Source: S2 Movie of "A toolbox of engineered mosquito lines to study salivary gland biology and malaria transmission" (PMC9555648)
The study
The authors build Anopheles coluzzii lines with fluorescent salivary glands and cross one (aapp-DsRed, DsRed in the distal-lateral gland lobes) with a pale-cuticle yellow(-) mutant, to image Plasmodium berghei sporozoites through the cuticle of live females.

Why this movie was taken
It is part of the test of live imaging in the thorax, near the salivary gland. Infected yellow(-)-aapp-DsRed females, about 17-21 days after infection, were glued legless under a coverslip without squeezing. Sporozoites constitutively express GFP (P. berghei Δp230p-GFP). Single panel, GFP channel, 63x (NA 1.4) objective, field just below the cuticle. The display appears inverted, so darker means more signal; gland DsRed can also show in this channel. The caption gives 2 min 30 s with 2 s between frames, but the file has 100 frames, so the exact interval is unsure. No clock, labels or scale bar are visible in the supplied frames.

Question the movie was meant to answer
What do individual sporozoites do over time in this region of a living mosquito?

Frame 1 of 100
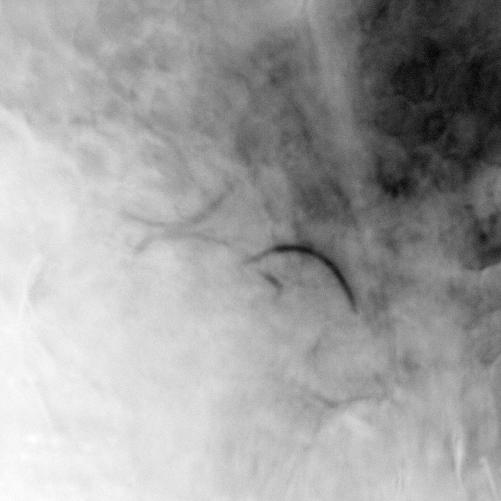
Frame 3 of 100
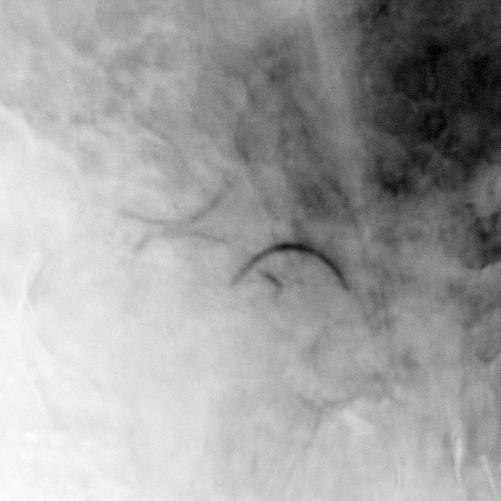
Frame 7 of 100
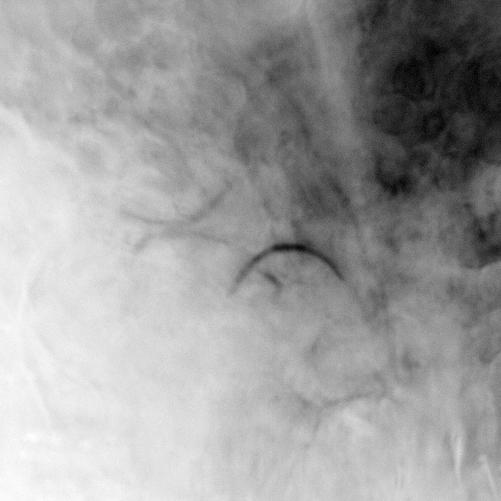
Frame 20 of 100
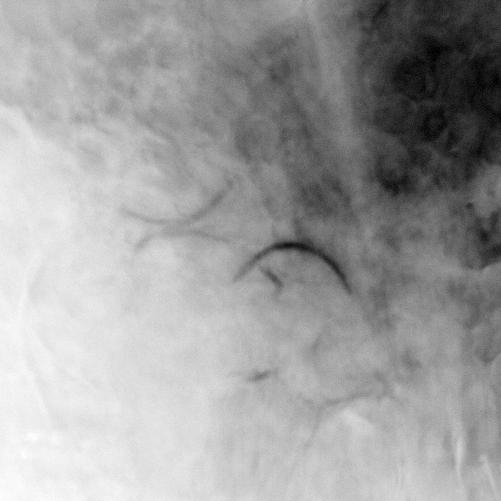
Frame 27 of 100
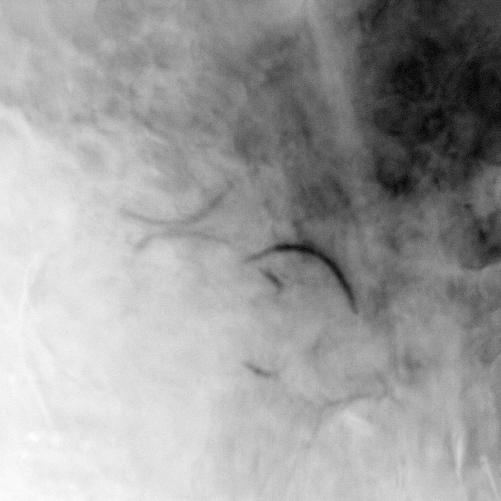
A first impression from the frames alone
The crescent moves between a few repeated stopping positions on one arc, as if it has detents. In the frames, the parasite starts at a home position, slides out by about a sixth of a body length, and goes slightly further by frame 7. It then returns to the same intermediate position it held at frame 3, stays there for about 13 frames (11-24), and snaps home in one step at 25. At 77 it makes a one-frame partial slip toward the same side and recoils. Reusing the same stops, with long dwells and fast steps, is more specific than a simple stall. Back-and-forth patch gliding is known from haemolymph sporozoites. Repeated discrete stops inside the mosquito could mean a few long-lived adhesion sites that the motor or elastic tension moves the cell between. This is inference: one cell, one full cycle, and an obstacle or a tissue groove could do the same.

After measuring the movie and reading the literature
Sporozoite slides back and forth; fixed stops unproven
One malaria parasite in a living mosquito slides out and back along its own curved outline with long pauses, a movement the paper already shows and names, but its two middle pauses are measurably apart and one out-and-back trip cannot show fixed stopping points.

What could not be tested comes first. There is one cell and one complete cycle, with no drug, mutant, adhesion image or fast imaging. No claim about cause or about sporozoites in general follows.

Seen: the crescent-shaped sporozoite slides along its own arc. Both ends shift together on nearly one path, while span changes only from about 139 to 145 degrees. It goes from home to 21 degrees, out to 31, back to 18-19 for about 13 frames, then home in one frame, where it remains apart from six slip frames. Nearby static structures hardly move, and step size is unrelated overall to tissue motion (0.06), although the first step coincides with the largest tissue movement.

The first reader's sequence therefore holds, but the exact reuse of the middle stop does not. The two middle pauses are 2.8 degrees, or 3 pixels, apart and their ranges do not overlap. Within the long home pause, none of 54 comparable window pairs differ that much. The return is a decaying approach, and none of the six slip frames ends at the middle position.

Some measurements favour stops. Frame 10 passes within 0.2 degrees of the first middle pause; home is regained within its own spread, which chance would give about 7.5% of the time; and some intermediate positions are never occupied. Pauses joined by moves that finish within one or two frames would also leave such gaps. I give several discrete stops about 10%.

The better explanation is patch gliding. The authors describe sporozoites that adhere in the centre and make jerky back-and-forth movements, cite this movie, and note that the patch may shift slightly. Figure 8B shows this cell displaced at 40 s and at home at the other times. Figures 7, S8 and S9 add no motility data. In vitro work describes the same movement over one small adhesion, and a stick-slip cycle. That an adhesion holds this cell is inferred, and a groove or end-stop may contribute.

The other movie, S1, shows pauses and jumps, mainly in orientation, but its cells merge in the segmentation, so reuse of stops is untestable there.

What is left as new is one position trace with a preferred home and a short decaying return. It is a detail of a movement already in the source paper, and deserves a low score.

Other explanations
1) Several long-lived discrete adhesion sites (detents). About 10%. For: f10 is within 0.2 deg of the first dwell, home recurs within its own spread, gaps in occupancy. Against: the long second dwell is 2.8 deg off the first, with 0 of 54 home windows showing such a difference; 0 of 6 slip frames end at the intermediate position; smooth relaxation on return. A uniform null gives 18% for a second dwell this close, so even the resemblance is weak.
2) Groove, tube or obstacle setting path and home position. About 25% as a contributing factor, compatible with patch gliding. For: constant path, home reuse, left end bent at home. Against: no such structure resolved.
3) Haemolymph flow or tissue beat. About 10%. For: authors allow flow in S1; the first outward step (f2) coincides with the largest tissue step, rank 1 of 99. Against: overall correlation 0.06; the larger steps at f3, f7, f10 and f25 rank 78, 78, 81 and 27.
4) Tilt or focus change. About 4%. For: span rises from 139 to about 145 deg, left tip is faint. Against: one end advances as the other retreats.
5) Drift or splice. Under 1%.
These are not exclusive, so the figures do not sum to 100.

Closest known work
Nearest: PMC9555648 (opened), the source, shows this cell and describes back-and-forth patch gliding; left as new is only the tip trace.
PMC12583564 (opened, passages): adhesion imaging in vitro shows patch gliders moving repeatedly over one small site. Same movement class; differs in being in vitro and one site rather than several stops.
PMC8557484 (opened, passages): patch gliding is over a single adhesion point, typical of haemolymph sporozoites; sporozoites move stick-slip. No stop positions in the passages read.
PMC12884444 (opened, passages): traction forces of gliding sporozoites; no repeated stops in passages returned.
PMC5438254 (opened, passages): late rear detachment with stretching and temporary arrest; differs, as our span changes only about 4%.
PMC9146008 (opened, passages): attached and waving haemolymph sporozoites.
PMC11631758 (not opened, abstract opening only): actin-flow model covering patch and pendulum gliding in Toxoplasma.
Munter 2009, cited by these for patch gliding, was not opened.

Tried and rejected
Sigmoid fits of the left tip were bimodal, replaced by threshold crossing at three levels, which agree on direction and size. Frame similarity scored the two middle dwells 0.98, seemingly the same stop, but it also scores middle vs home 0.905, so it was too insensitive. My earlier statement that home recurrence is offset by 1.2 deg was too strict: f1 is inside home's own spread. S1 segmentation failed to separate the cells. Drift, tissue motion and splicing tested. Searches for discrete stops or recoil found no matching report.

